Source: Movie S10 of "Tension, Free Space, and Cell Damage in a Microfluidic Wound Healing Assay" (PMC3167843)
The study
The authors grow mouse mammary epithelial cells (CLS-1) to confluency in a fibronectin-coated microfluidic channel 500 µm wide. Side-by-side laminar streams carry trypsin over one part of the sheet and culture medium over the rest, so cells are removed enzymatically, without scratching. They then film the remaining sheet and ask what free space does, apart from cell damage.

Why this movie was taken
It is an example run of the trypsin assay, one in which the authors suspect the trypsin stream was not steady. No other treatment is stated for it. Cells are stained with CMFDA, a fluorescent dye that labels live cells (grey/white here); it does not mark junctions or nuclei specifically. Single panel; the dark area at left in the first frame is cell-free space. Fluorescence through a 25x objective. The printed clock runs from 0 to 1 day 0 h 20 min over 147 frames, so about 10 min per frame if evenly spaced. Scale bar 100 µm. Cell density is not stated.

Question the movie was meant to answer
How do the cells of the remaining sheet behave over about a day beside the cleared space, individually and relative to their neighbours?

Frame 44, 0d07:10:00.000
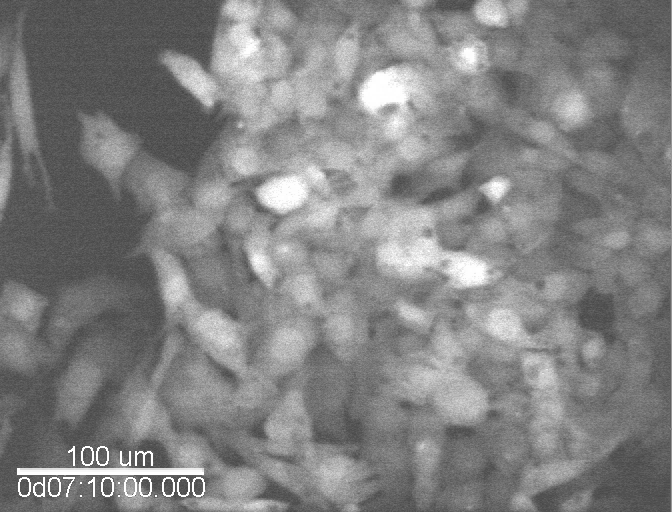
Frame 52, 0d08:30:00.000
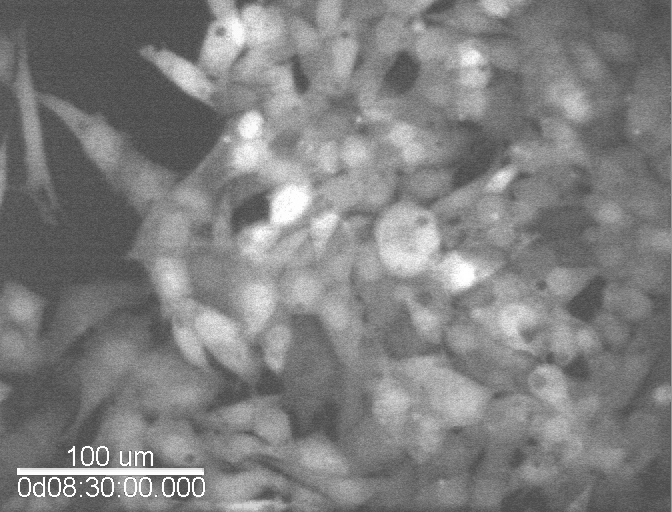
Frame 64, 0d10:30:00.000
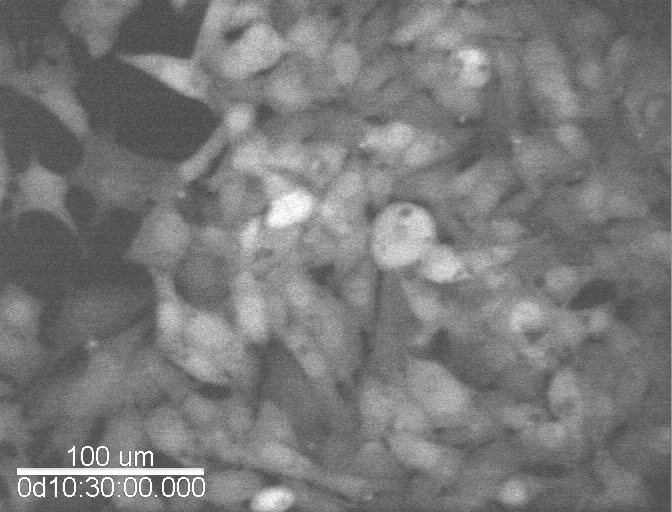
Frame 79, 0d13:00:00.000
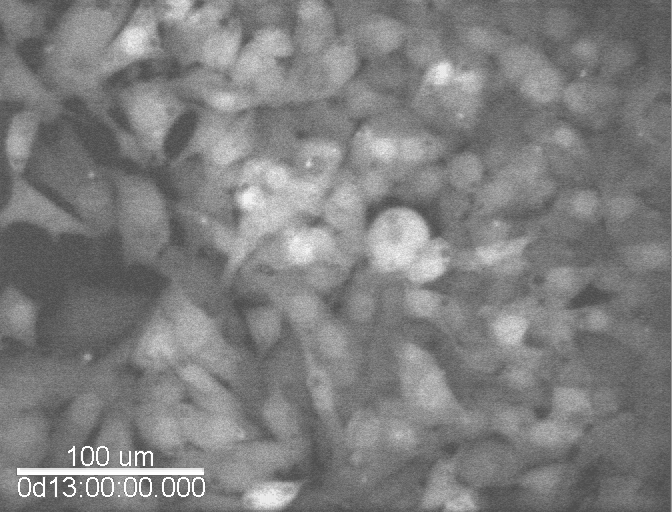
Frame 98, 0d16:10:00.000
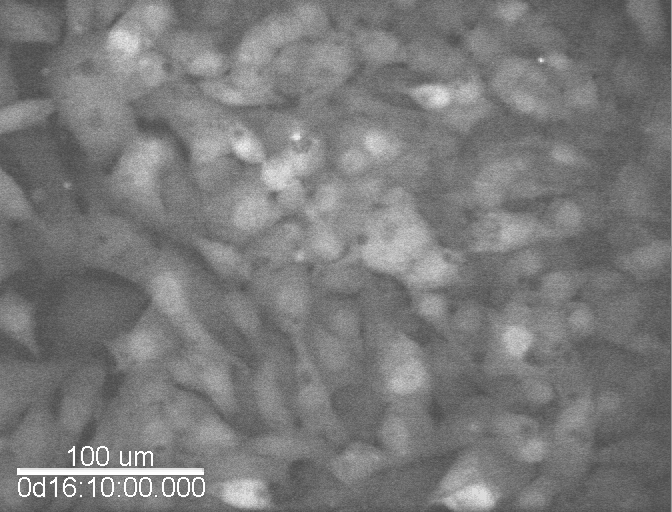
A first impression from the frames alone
An interior cell stays a sphere for about 5 hours, then respreads undivided. Seen: the cell is a smooth sphere about 34 µm across by 8:30 and keeps its dye and dark inclusions. It stays round until about 13:30, flattens on one side by 14:00, and is a broad angular cell by 16:10. No cleavage is seen. Known: mitotic rounding usually lasts about an hour or less, and a lysed cell would lose CMFDA. Inference: a long, reversible loss of adhesion far from the free edge, or a failed mitosis (arrest then slippage into a polyploid cell). Its large size keeps the second option open, and the notes did not consider it.

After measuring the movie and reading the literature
One interior cell rounds for hours, then unrounds
In one mammary cell sheet whose cell contacts were probably weakened by stray trypsin, one large vacuole-bearing cell became nearly circular for about five hours and turned angular again without a visible division, but it was already compact beforehand and the cause cannot be read from a whole-cell dye.

Two limits come first. The claim rests on one cell in one movie, and the tests that would name a cause (a DNA label, an adhesion label or z-stack, a mitosis timed in the same sheet) do not exist here. One test I could run, whether the cell's dim inner patch stands out, came out mostly against me: with a matched search it was the darkest spot in only 31 of 86 frames. That null includes a true vacuole, and a rerun excluding it gave no output.

What is seen is a mammary sheet filling cleared space after a trypsin run the authors suspect was unsteady. About 66 µm behind the old border, one bright vacuole-bearing cell becomes circular. A circle-edge score roughly doubles between frames 47 and 50, stays high to about frame 80 and falls back. By the clock this is about 5 h, near the first reader's value; Methods quote half that frame interval. Focus jumps and saturation do not explain it. No cleavage was seen.

The cell did not ball up from a flat state. Its area and median radius hardly change before, during or after, and away from its bright neighbour the outline is already fairly even at frame 32 and still so at frame 86. 'Respreads' therefore overstates a change from compact and angular to circular and back. A dark crescent shows lost contact with some neighbours; loss of grip on the substrate is not shown.

Its make-up is uncertain. Two round lobes, possibly nuclei, are visible at frames 13-19 and again at 112-120, and a dimmer body bearing the vacuole joins the outline at frames 20-33. The two-tone pattern persists through most of the round phase, which fits stacked cells or uneven thickness better than fusion. If the lobes are nuclei of one cell, it was multinucleate before rounding, so slippage is not needed to explain its size. Slippage is less likely than non-mitotic rounding but not excluded.

None of four other CMFDA movies shows the full sequence; one, with E-cadherin blocked, has a loose parallel. The paper's text and Figures 1, 4, 5 and 6 do not report it; other figures were not opened. The nearest relative is the outer cell of an entotic pair, which rounds and reflattens over hours in monolayers (PMC5624876); interphase rounding after de-adhesion is also known (PMC10165398). This is a genuine but single, unexplained case of a known kind of behaviour.

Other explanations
1. Two stacked, merged or fused cells. For: a bright lower body and a dimmer vacuole-bearing upper body come to share an outline at f20-33. The upper/lower brightness ratio stays 0.64-0.66 at f32-56, is 0.76-0.80 at f62-74, falls to 0.66 at f86 and reaches 0.95 at f110. My earlier statement that it evens out by f52 was wrong. Persistent two-tone speaks against open fusion (a cytoplasmic dye should mix fast) but fits stacking or uneven thickness; the upper half also contains the vacuole and patch. About 22%. 2. Outer cell of a cell-in-cell pair: published outer cells round and reflatten (PMC5624876). No bright inner cell with its own outline is seen. About 15%. 3. Mitotic arrest and slippage. Against: 5 h without a spindle drug; possible multinucleate lobes before rounding; no contraction. Not excluded without DNA. About 13%. 4. Focus or display artefact: no focus jump or saturation at the transitions. About 5%. Extrusion or death: a neighbouring large vacuolated cell vanishes between f48 and f49, but the target remains.

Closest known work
Nearest: PMC5624876 (opened). In adherent MCF7/A431 monolayers the outer entotic cell goes from flat to rounded (stages III-V) and flattens again; stages last about 1, 7, 3, 3 and >24 h; 13 MCF7 pairs were tracked, 4 inner cells escaping. Same: hours-long reversible rounding of an adherent epithelial cell. Differs: an inner cell is visible there, none is identified here. PMC10165398 (opened): interphase HeLa cells round actively after partial de-adhesion and can respread on replating; over minutes, whole culture. Left as new: only one unexplained instance in a healing CLS-1 sheet. PMC6274067, PMC5505699, PMC9957731: title and abstract opening only.

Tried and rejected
Threshold/watershed segmentation leaked and lost the cell: discarded. A check and a check gave no output. Circle scan in a check was biased to small radii: not used; a check finds the target but is not specific. My first null for the dim patch (fixed positions, 86 of 86) was unfair because only the patch was searched for; the matched null gives 31 of 86, so it no longer supports excluding mitosis. Equalised dye by f52: withdrawn. Division at f103-108 as a mitosis control: could not be established. Fusion with the right-hand neighbour at f80-97: rejected, it is separate again from f99.

